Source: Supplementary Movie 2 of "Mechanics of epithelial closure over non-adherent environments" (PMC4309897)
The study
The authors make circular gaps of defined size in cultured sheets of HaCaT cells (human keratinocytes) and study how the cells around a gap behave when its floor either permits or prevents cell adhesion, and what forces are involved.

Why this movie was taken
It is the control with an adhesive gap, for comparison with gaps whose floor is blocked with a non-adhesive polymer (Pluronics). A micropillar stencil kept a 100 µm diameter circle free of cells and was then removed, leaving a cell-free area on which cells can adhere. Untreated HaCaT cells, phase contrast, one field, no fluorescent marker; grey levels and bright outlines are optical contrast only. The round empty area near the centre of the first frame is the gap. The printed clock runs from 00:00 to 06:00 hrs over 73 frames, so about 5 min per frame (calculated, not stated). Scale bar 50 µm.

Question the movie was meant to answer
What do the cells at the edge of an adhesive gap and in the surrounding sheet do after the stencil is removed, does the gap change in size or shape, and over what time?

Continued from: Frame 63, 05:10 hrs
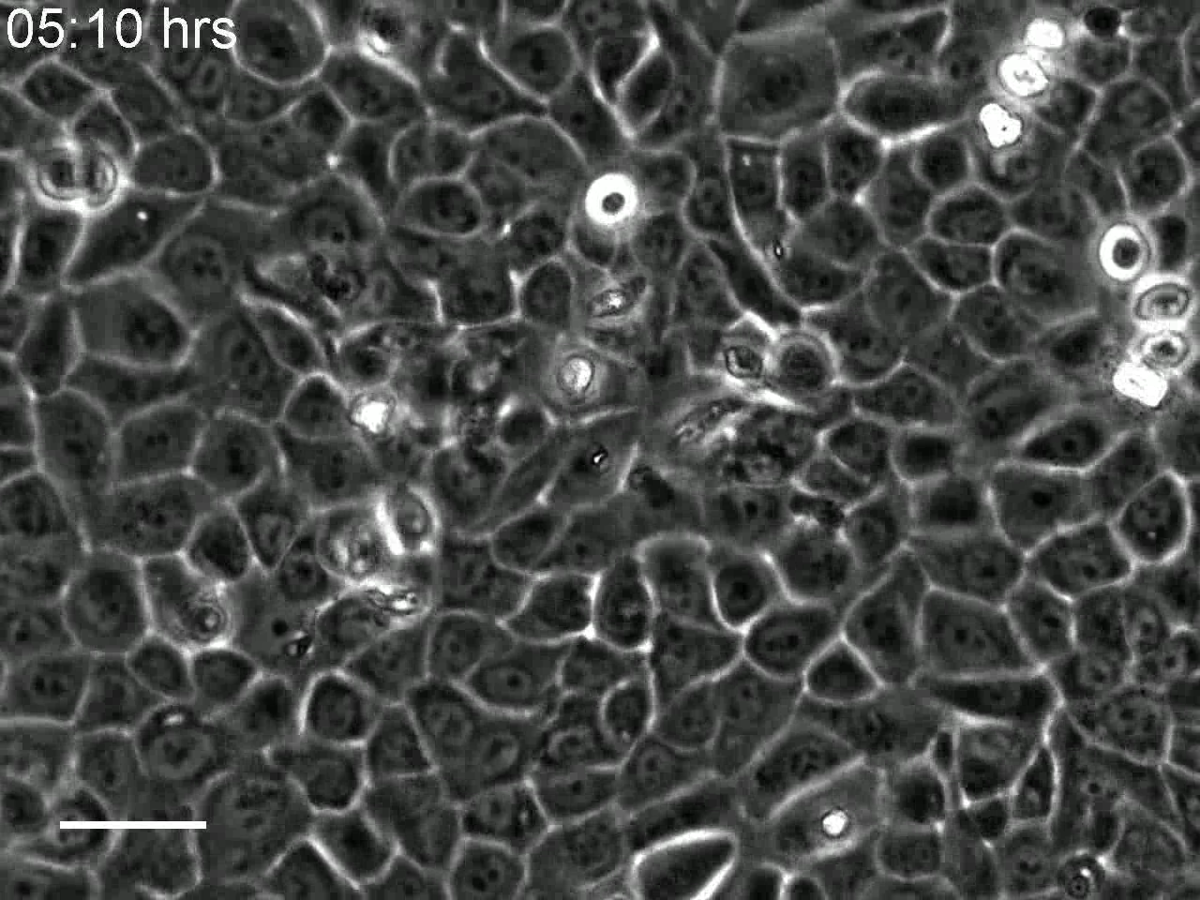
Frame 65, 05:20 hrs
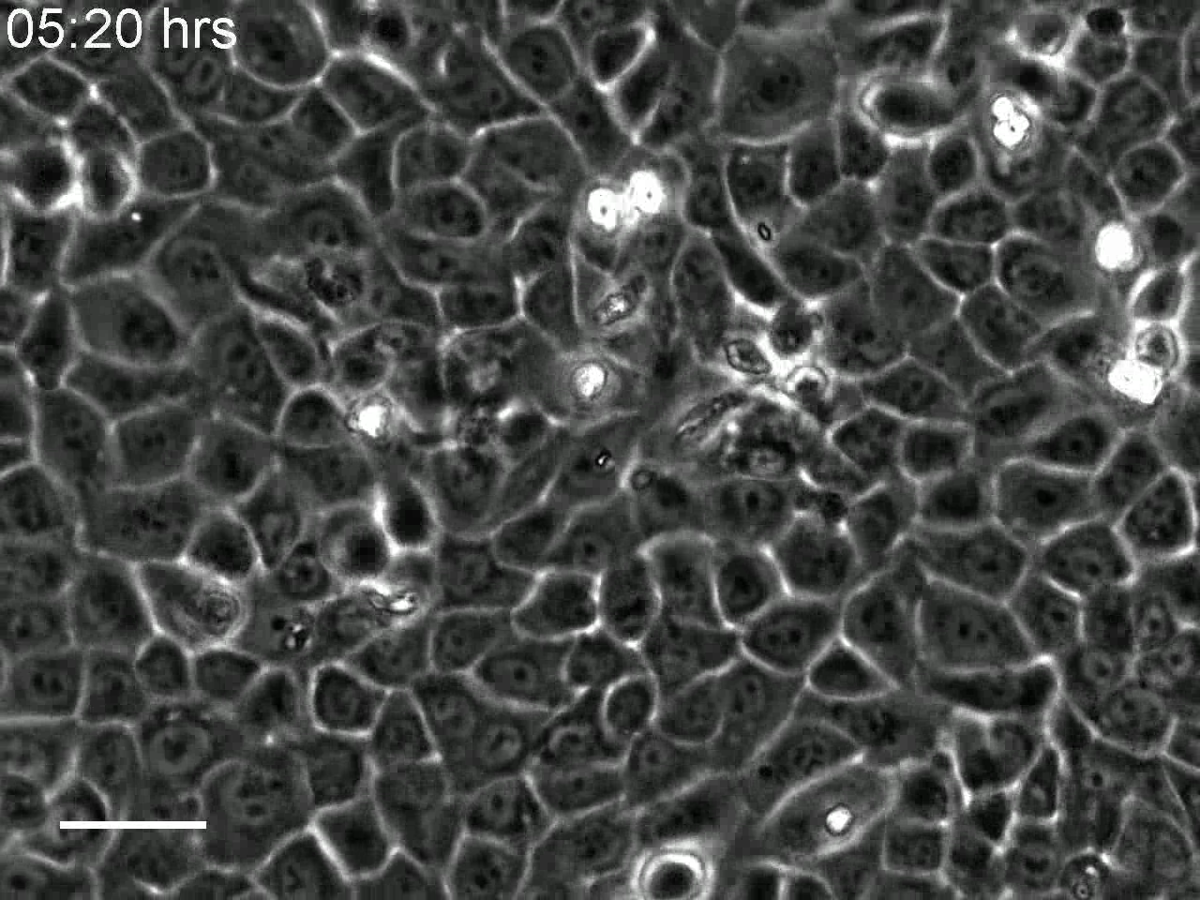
The closed sheet is still dividing. The dome beside the former upper-right rim, which I had left open to reversal, cleaves into two stacked bodies by 05:15, and these separate by 05:20. It was therefore most likely a slow mitotic entry, about 70 minutes from first doming to cleavage. The round cell below the top-centre daughters is single at 05:15 and two bright bodies by 05:20, about 30 minutes after tightening.

Earlier daughters are beginning to re-spread: the far upper-left pair and the pair below the former left rim have darkened and lost most of their inner halos but keep thick, bright borders, so they are not yet flat. The very bright top-right pair has largely lost its halos, supporting division. Its lobed neighbour stays condensed, as expected of apoptosis.

The compact right-hand cell loses its dark centre by 05:15 without cleaving, so division and death both remain possible. At the bottom edge, an elongated keratinocyte rounds up within 10 minutes, and a top-right cell begins retracting, both probably entering mitosis. The former gap remains sealed even as a cell bordering it divides, so neighbours there maintain coverage.

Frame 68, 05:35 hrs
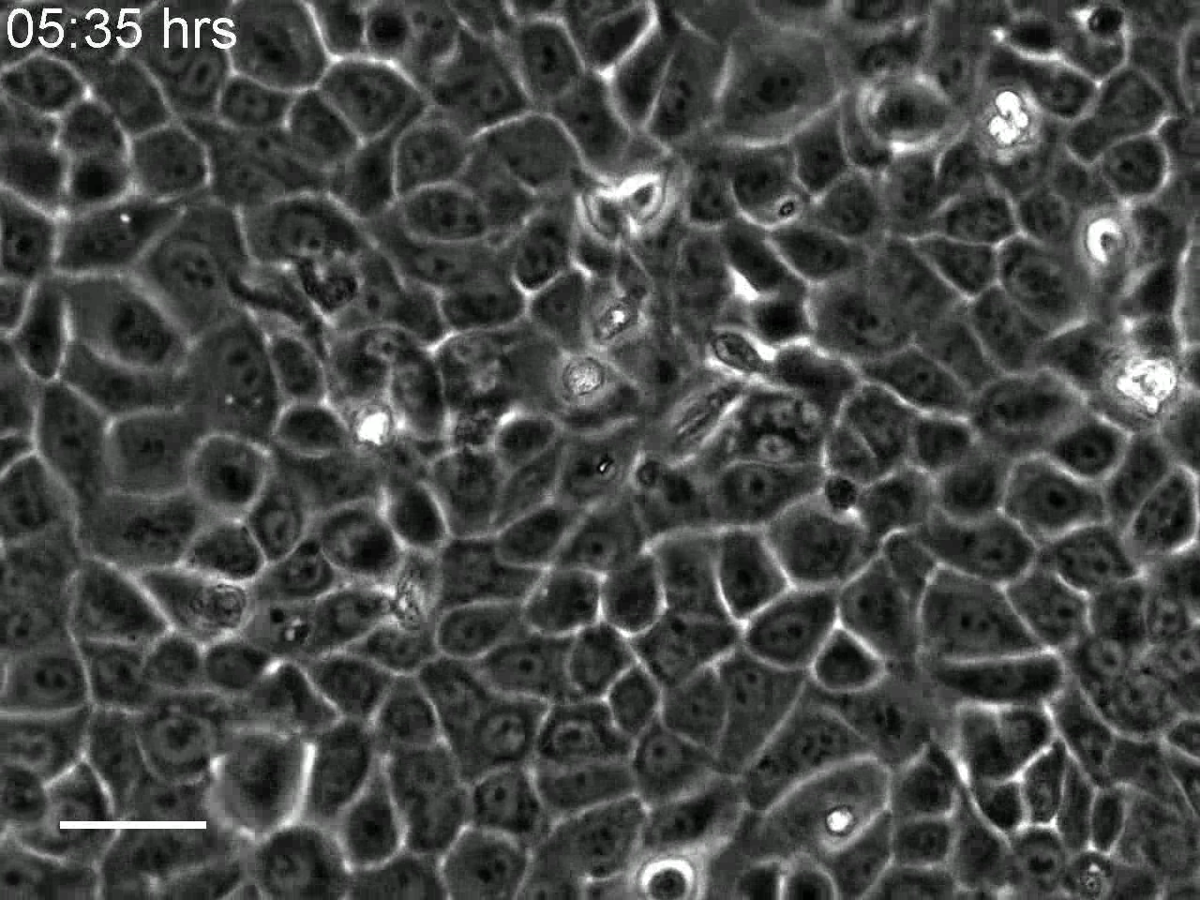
The closed sheet is returning recent daughters to its flat monolayer, while few new cells round up. The dome beside the former upper-right rim is confirmed as a division: its lower daughter spreads into a dark, elongated cell by 05:25–05:30, and the upper one loses its halo. Below the top-centre daughters, the newer pair begins to flatten in sequence: the left daughter's halo thins first, while the right one is still strongly haloed at 05:35. Each daughter probably relaxes its cortex and re-adheres on its own schedule. The thick borders of the far upper-left and left-rim pairs thin by about 05:30.

A broad, flat keratinocyte at the lower left abruptly gains a raised, bright edge between 05:30 and 05:35, probably entering mitosis. The bottom-edge cell stays round.

The compact right-hand cell regains a dark centre, then becomes crescent-shaped without cleaving, so its fate remains open. A rounded body beside the closed site, which has brightened and dimmed repeatedly with its outline intact, fades again by 05:35; turning or shifting in height explains this better than membrane failure. The gap stays sealed.

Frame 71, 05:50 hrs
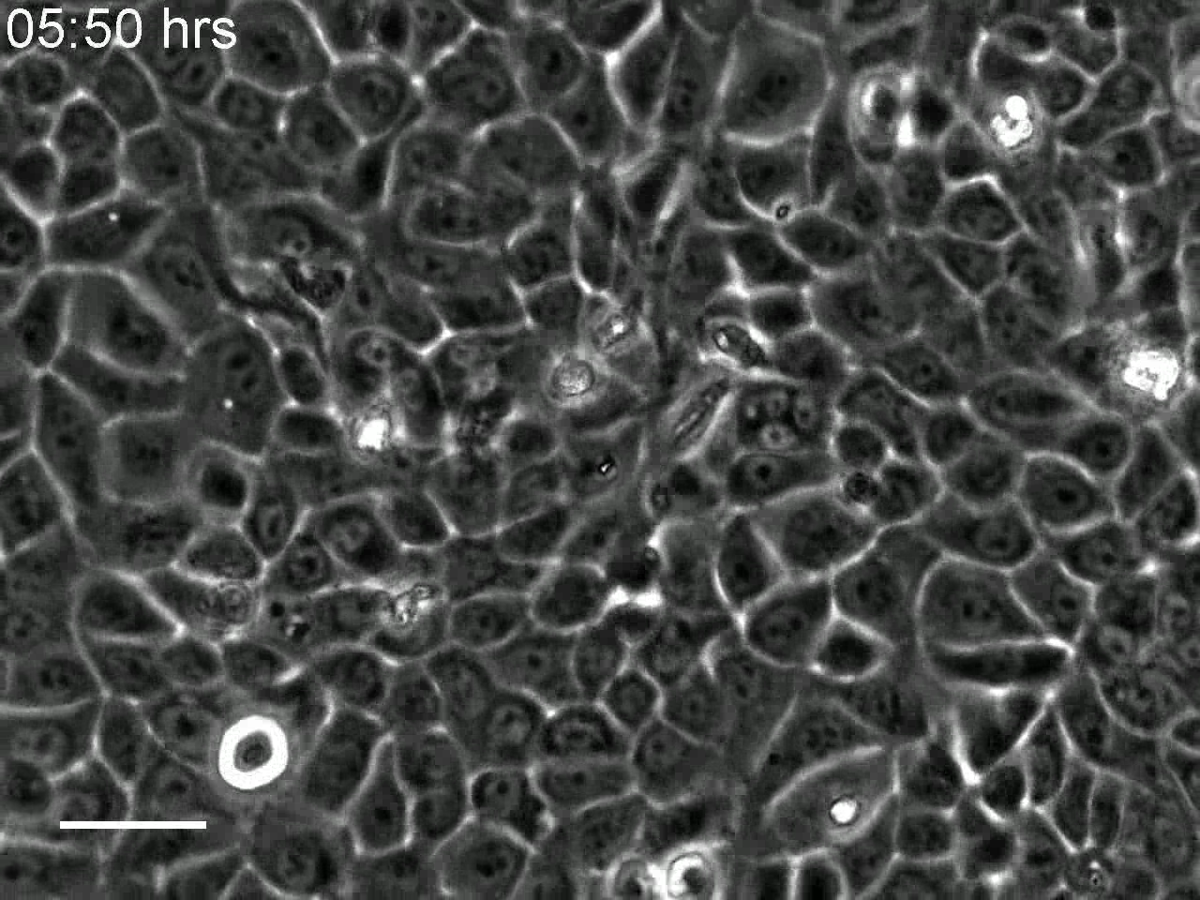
The closed sheet completes three more divisions and tucks another cell into mitosis. The top-right keratinocyte that began retracting at 05:20 shows a central line at 05:40 and is two bodies by 05:45. The bottom-edge cell elongates at 05:45 and cleaves by 05:50, about 30 minutes after rounding. The lower-left cell tightens from a broad polygon to a smooth, brightly haloed circle about 24 µm across, probably through rising cortical tension and adhesion release.

Just below the closed site, a small oval keratinocyte with a dark, featureless centre gains a pale band across its middle at 05:45 and is two dark bodies with a bright cleft between them by 05:50. This is most likely a division that, like the teardrop cell's, proceeds without full rounding, perhaps because close-packed neighbours confine it.

The compact right-hand cell fades from a crescent into flat, grey outlines by 05:45. It therefore respread rather than condensing, which weakens death; a division stacked in depth or mitotic exit without cleavage remain possible. Below the top-centre pair, the right daughter at last loses its halo by 05:45. The gap stays sealed.

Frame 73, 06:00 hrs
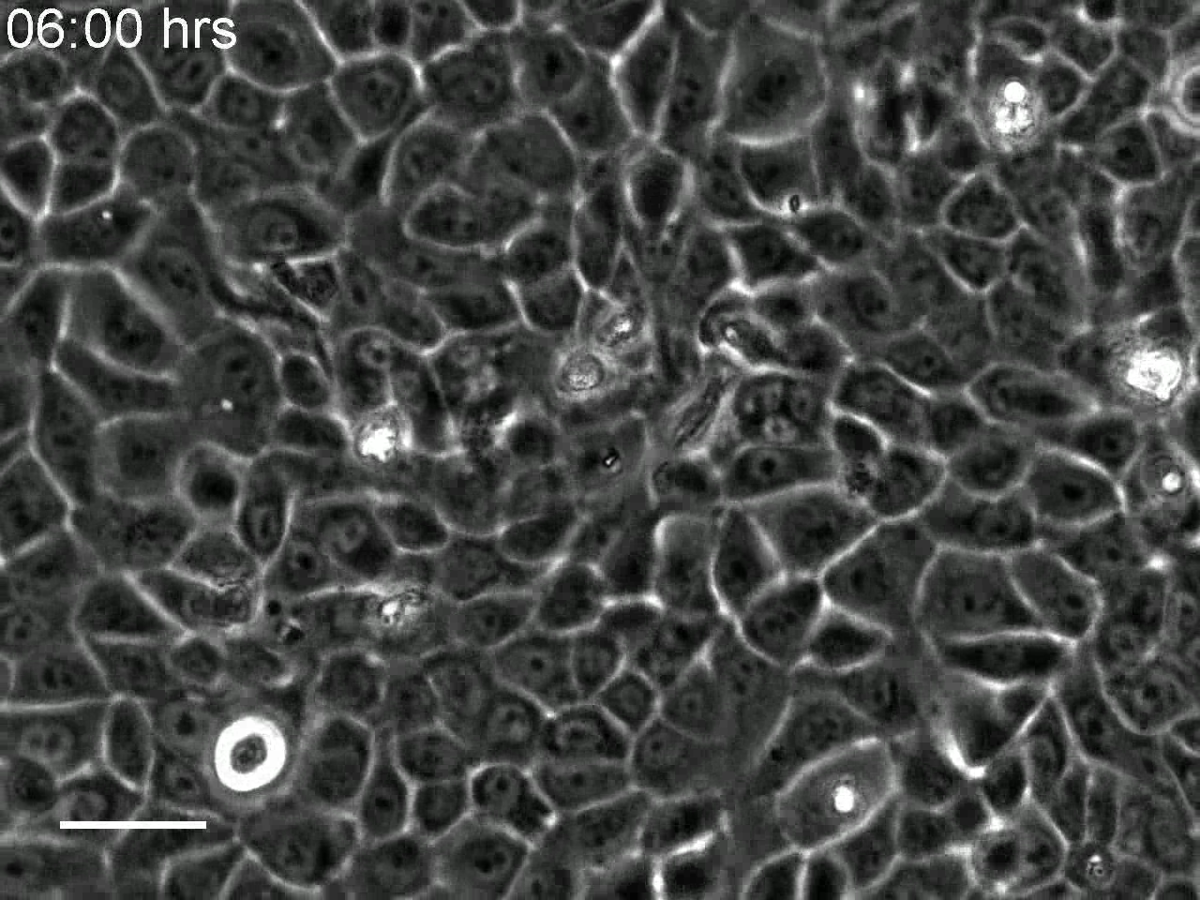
The closed sheet reaches the end of the movie intact: the gap, sealed by about 02:25, has stayed shut for some three and a half hours while division continued around it. The bottom-edge daughters flatten within 10 minutes of cleavage, and the top-right pair loses much of its central halo, so both are probably re-adhering as cortical tension falls. The two bodies below the closed site also spread into flat cells that keep one sharp border between them, confirming division close to the healed area. The lower-left keratinocyte stays smooth, round and uncleaved, compatible with mitosis only recently entered. A lower-right cell domes by 05:55, perhaps another entry. At the far right, a round, granule-bearing body appears abruptly at 06:00, more likely a loose cell settling onto the sheet than one forming there.

Overall, unequal, fan-led advance favours crawling as the main closure route here, although a cable contribution cannot be excluded without actomyosin labelling.

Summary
HaCaT keratinocytes closed the adhesive gap mainly by crawling onto its floor. The roughly 100 µm circle shrank only slightly in the first 10 minutes. Edge cells then spread thin, probably lamellipodial fronts, which would pull on new integrin adhesions. Bare floor fell to about 80 µm at 00:35, 60 µm at 01:20 and 40–50 µm at 01:50. The top centre and left edge led first; bottom cells, with followers moving behind them, supplied much of the final push. The gap became angular, then a crescent at 02:20, and no bare floor was resolvable by about 02:25.

Followers moved unequally: by about 03:05 the rows below the gap had shifted nearly 30 µm inward and the left side about 16 µm, while the top and right moved only a few micrometres. Drift ended by about 03:20–03:35, as cells repacked over the closed site. From about 03:05, keratinocytes across the field rounded up. Most divided, usually 30–50 minutes later, and their daughters flattened back into the sheet; a few divided without fully rounding. Rounding would reflect rising cortical tension and loosened adhesion. The site stayed sealed to 06:00.

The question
Edge cells spread inward behind thin fronts, the surrounding sheet followed, and the gap shrank from a circle to nothing in about 2 h 25 min. The movie answers this clearly: 00:00 shows the open gap, 00:35–02:10 its uneven narrowing, 02:20–02:25 the final closure, and 02:35–06:00 lasting coverage. It answers the mechanism only partly. Broad fans, unequal sides and closure to a slit favour crawling; in other epithelia crawling leaves a rough edge, whereas a purse string rounds and smooths it, and the two can coexist (PMC4510701). The smooth lower-right margin at 02:10 leaves room for an actomyosin cable. Phase contrast shows neither forces nor junctions. One field gives no variability, and comparison with non-adhesive gaps needs the other movies.

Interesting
First, three likely divisions fell in the first hour (two near 00:25, one at 01:00), none was evident between about 01:05 and 03:45, and about seventeen followed by 06:00. Stretching might promote mitotic entry, as reported through Piezo1 in other epithelia (PMC12571905); recovery from stencil removal could also do so. Confidence is low, because many dividing cells lay far from the gap and early borders were faint, which may hide divisions. Mitotic counts in FUCCI-labelled sheets with and without gaps, plus Piezo1 inhibition, would test this.

Second, the leading side changed from top and left to bottom, and early advance lagged beside rounded bodies. I am fairly sure of the unevenness, less sure that these bodies obstruct crawling. Traction maps with Lifeact, and Rac or myosin inhibition, would separate local lamellipodia from cable tension; clean and debris-bearing rims could also be compared.

Third, two granular masses lay side by side behind the upper-left rim from the first hour, next to a rounded body that lost its brightness by about 00:15. They appeared to share one outline by 02:15; one shrank between 03:05 and 03:35, yet both persisted. They could be cell remains taken up by a keratinocyte, or parts of one damaged cell; confidence is low. Confocal side views with mosaic membrane labels, a caspase reporter and a lysosomal dye would distinguish these.

